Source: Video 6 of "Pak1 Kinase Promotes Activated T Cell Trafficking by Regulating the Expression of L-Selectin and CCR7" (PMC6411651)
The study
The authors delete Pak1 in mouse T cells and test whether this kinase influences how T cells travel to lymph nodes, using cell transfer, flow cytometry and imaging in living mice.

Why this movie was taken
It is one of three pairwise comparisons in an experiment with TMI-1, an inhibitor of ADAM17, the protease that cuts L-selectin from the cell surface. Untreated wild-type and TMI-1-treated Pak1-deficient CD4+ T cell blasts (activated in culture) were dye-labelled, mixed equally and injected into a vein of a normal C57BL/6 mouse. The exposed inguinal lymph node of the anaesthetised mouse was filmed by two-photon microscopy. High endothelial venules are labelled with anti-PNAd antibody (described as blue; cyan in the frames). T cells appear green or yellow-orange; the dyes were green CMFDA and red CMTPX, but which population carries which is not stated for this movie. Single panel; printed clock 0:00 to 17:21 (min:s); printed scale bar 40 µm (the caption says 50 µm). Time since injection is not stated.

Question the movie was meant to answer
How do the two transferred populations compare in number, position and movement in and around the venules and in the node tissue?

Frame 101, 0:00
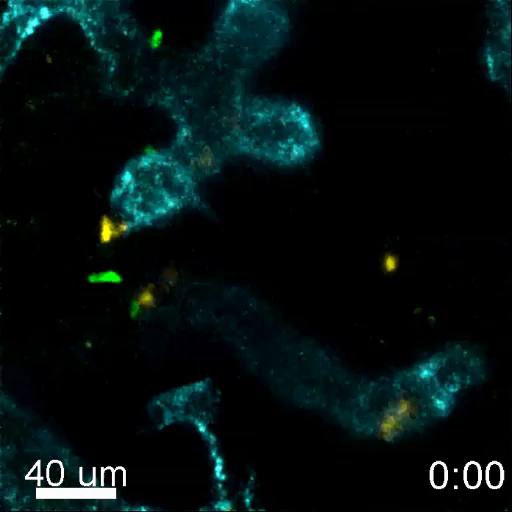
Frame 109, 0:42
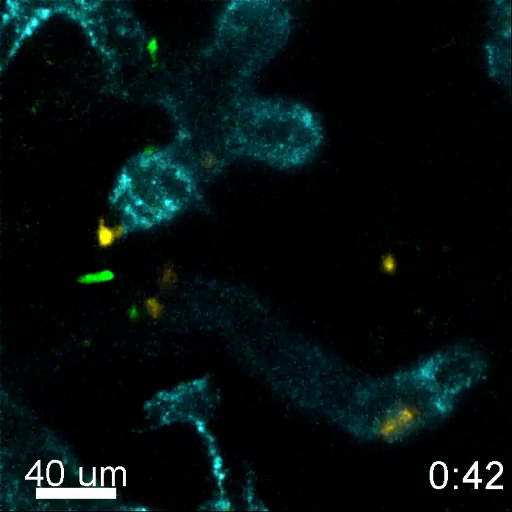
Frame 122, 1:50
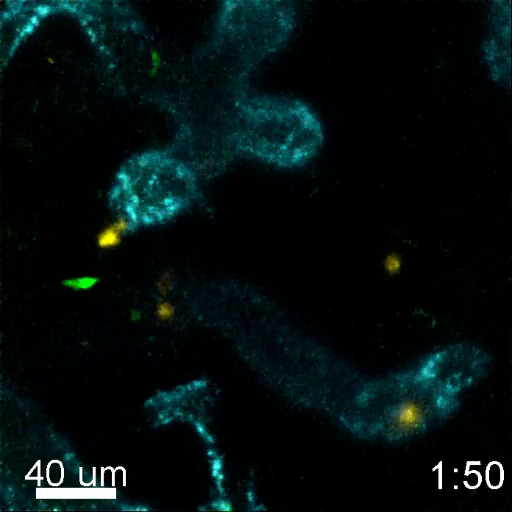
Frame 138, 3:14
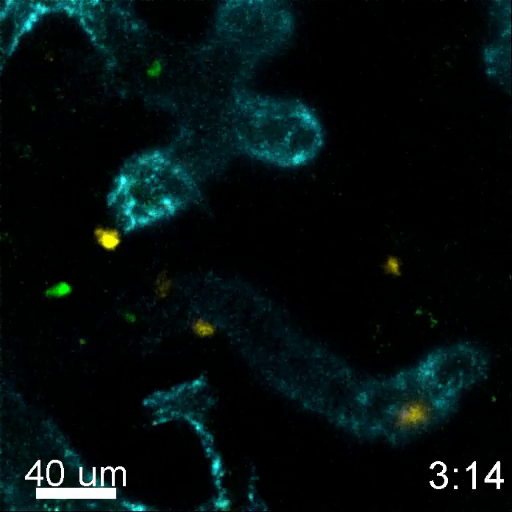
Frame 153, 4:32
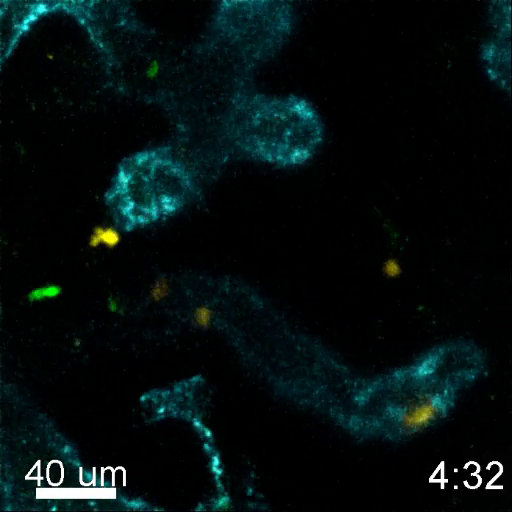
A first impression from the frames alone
Mutant blast appears to leave at a PNAd-bright wall patch that was there before it arrived. Frames: a bright PNAd patch sits on the outer wall at 0:00 and is still visible beside the approaching cell at about 4:27. The mutant blast slides onto it, overlaps it at about 5:24-5:45, brightens there, and moves outward from about 5:56. The patch is visible again at nearly the same place from about 8:22 to the end. Knowledge: in other work T cells leave the perivascular channel at few sites (PMC9715433). Inference: the patch may mark a preferred crossing or adhesion site, for example a thick endothelial junction or pocket, rather than being made by the crossing. A tangentially cut wall fold would look similar, and this is one cell.

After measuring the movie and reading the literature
T cell passes bright vessel spot while leaving
One immune cell leaving a lymph-node vessel passes across a spot of strong vessel label that was there before and after it, but it clears the vessel outline about 9 micrometres further out, and a flat image cannot show that it crossed the wall at that spot.

What cannot be tested comes first. Whether this cell crossed the wall at the bright spot needs depth, which a flat movie lacks, and whether such spots are preferred needs many exits. I could track two in all: this one and one in Video 7.

T cells leave the blood in lymph nodes through high endothelial venules, whose wall carries PNAd, the ligand of L-selectin. The first reader saw a TMI-1-treated Pak1-deficient blast seem to leave at a PNAd patch that already existed. The title card confirms the cell's identity.

The patch is real (1 of 1). It is there from the first frame, 2-3 times brighter than the neighbouring vessel and among the brightest spots near the edge. Drift and bleed-through do not explain it. It does not brighten under the cell and remains afterwards, so the cell did not make it. The cell covers most of it between frames 165 and 186.

That the cell leaves there is not shown. The patch lies 7-8.5 µm inside the outline, and the cell is half outside at frame 193-195, 8.5-10 µm from the patch centre. Rim label there is above average but not exceptional (77-94th percentile). The brightest label within 9 µm of the exit is at the 81-89th percentile of the whole outline and the 70-74th of the nearby rim. These values lean mildly towards the first reader's idea, as does a fluorescence rise of which about half comes before the cell is more than 16% outside. The rest comes as it clears the vessel, which could be emergence from scattering tissue or a focus change (inference).

The Video 7 exit does not repeat the pattern: bright label nearby is at the 49-78th percentile and rim label mostly at the 5-9th. A Video 5 event could not be tracked. In Video 7 another cell comes from tissue, overlaps the vessel and leaves again, so overlap alone does not prove crossing.

The source paper shows two blasts leaving venules (Fig 1D), counts cells in the TMI-1 experiment (Fig 4F) and gives track durations in Fig S1B (legend). Nothing seen maps exits onto PNAd. Exit hot spots and a PNAd role are already described in 3D (PMC9715433); junctional crossing and pockets in PMC6581778.

The best reading is an ordinary exit or passage whose projected path crosses a stable bright fold or junction (about 75%). A PNAd-marked exit site is not excluded, but rests on one cell.

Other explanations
(1) A real preferred crossing or adhesion site (PNAd-rich junction or pocket): about 10%. For: 1 of 1 cell here crosses it; long overlap; brightening starts there; exit rim above average; PNAd aids post-luminal migration (PMC9715433). Against: exit rim displaced by about 9 µm; the one other trackable exit (Video 7) shows bright label nearby at only the 49-78th percentile and rim label at the 5-9th (61st with the tightest outline).

(2) The cell was never in the lumen and passed above or below the vessel: about 15%. For: 1 red cell in Video 7 comes from tissue, overlaps the vessel, turns whitish and leaves, the same appearance with no exit from the lumen. Against: our cell is over the vessel from frame 101, dim, then brightens about twofold. Neither point settles depth.

(3) Patch made by the cell or by dye bleed-through: under 2%; it exists before and after.

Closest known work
Nearest: PMC9715433 (passages opened). T and B cells use hot spots to cross HEV endothelium and the fibroblastic sheath; sheath sites are fewer and favour places covered by CD11c+ dendritic cells; lowering or blocking PNAd delays passage; PNAd at endothelial junctions and abluminally is discussed. Same: discrete exit sites and a PNAd role. Different: 3D data, many cells, other markers. Left as new: only the suggestion that a pre-existing PNAd-bright spot marks the site, which is untested here.

PMC6581778 (passages opened): about 90% of naive lymphocytes cross HEVs at endothelial junctions and then rest in HEV pockets. Same: exit at structured wall sites. Different: junction label, no PNAd patch.

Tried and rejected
Dye bleed-through (6-10, once 29, grey levels) and stage drift (0.2 px or less): rejected. Repeated frames: 46 of 199 steps are near-duplicates; sampling is coarser but minute-scale timing stands. Gain change as cause of brightening: an isolated cell shows no matching lasting rise; an earlier box missed that cell and was discarded. Exit comparison: my first scoring used hand-picked points 11-14 px from the outline (64th and 30th percentiles); these are withdrawn. Automated tracking then gave the Video 7 exit with four outline thresholds but failed on it in a check because the window was too short. The Video 5 event never scored as outside (probably a merge with the neighbouring cell), so it is not counted.

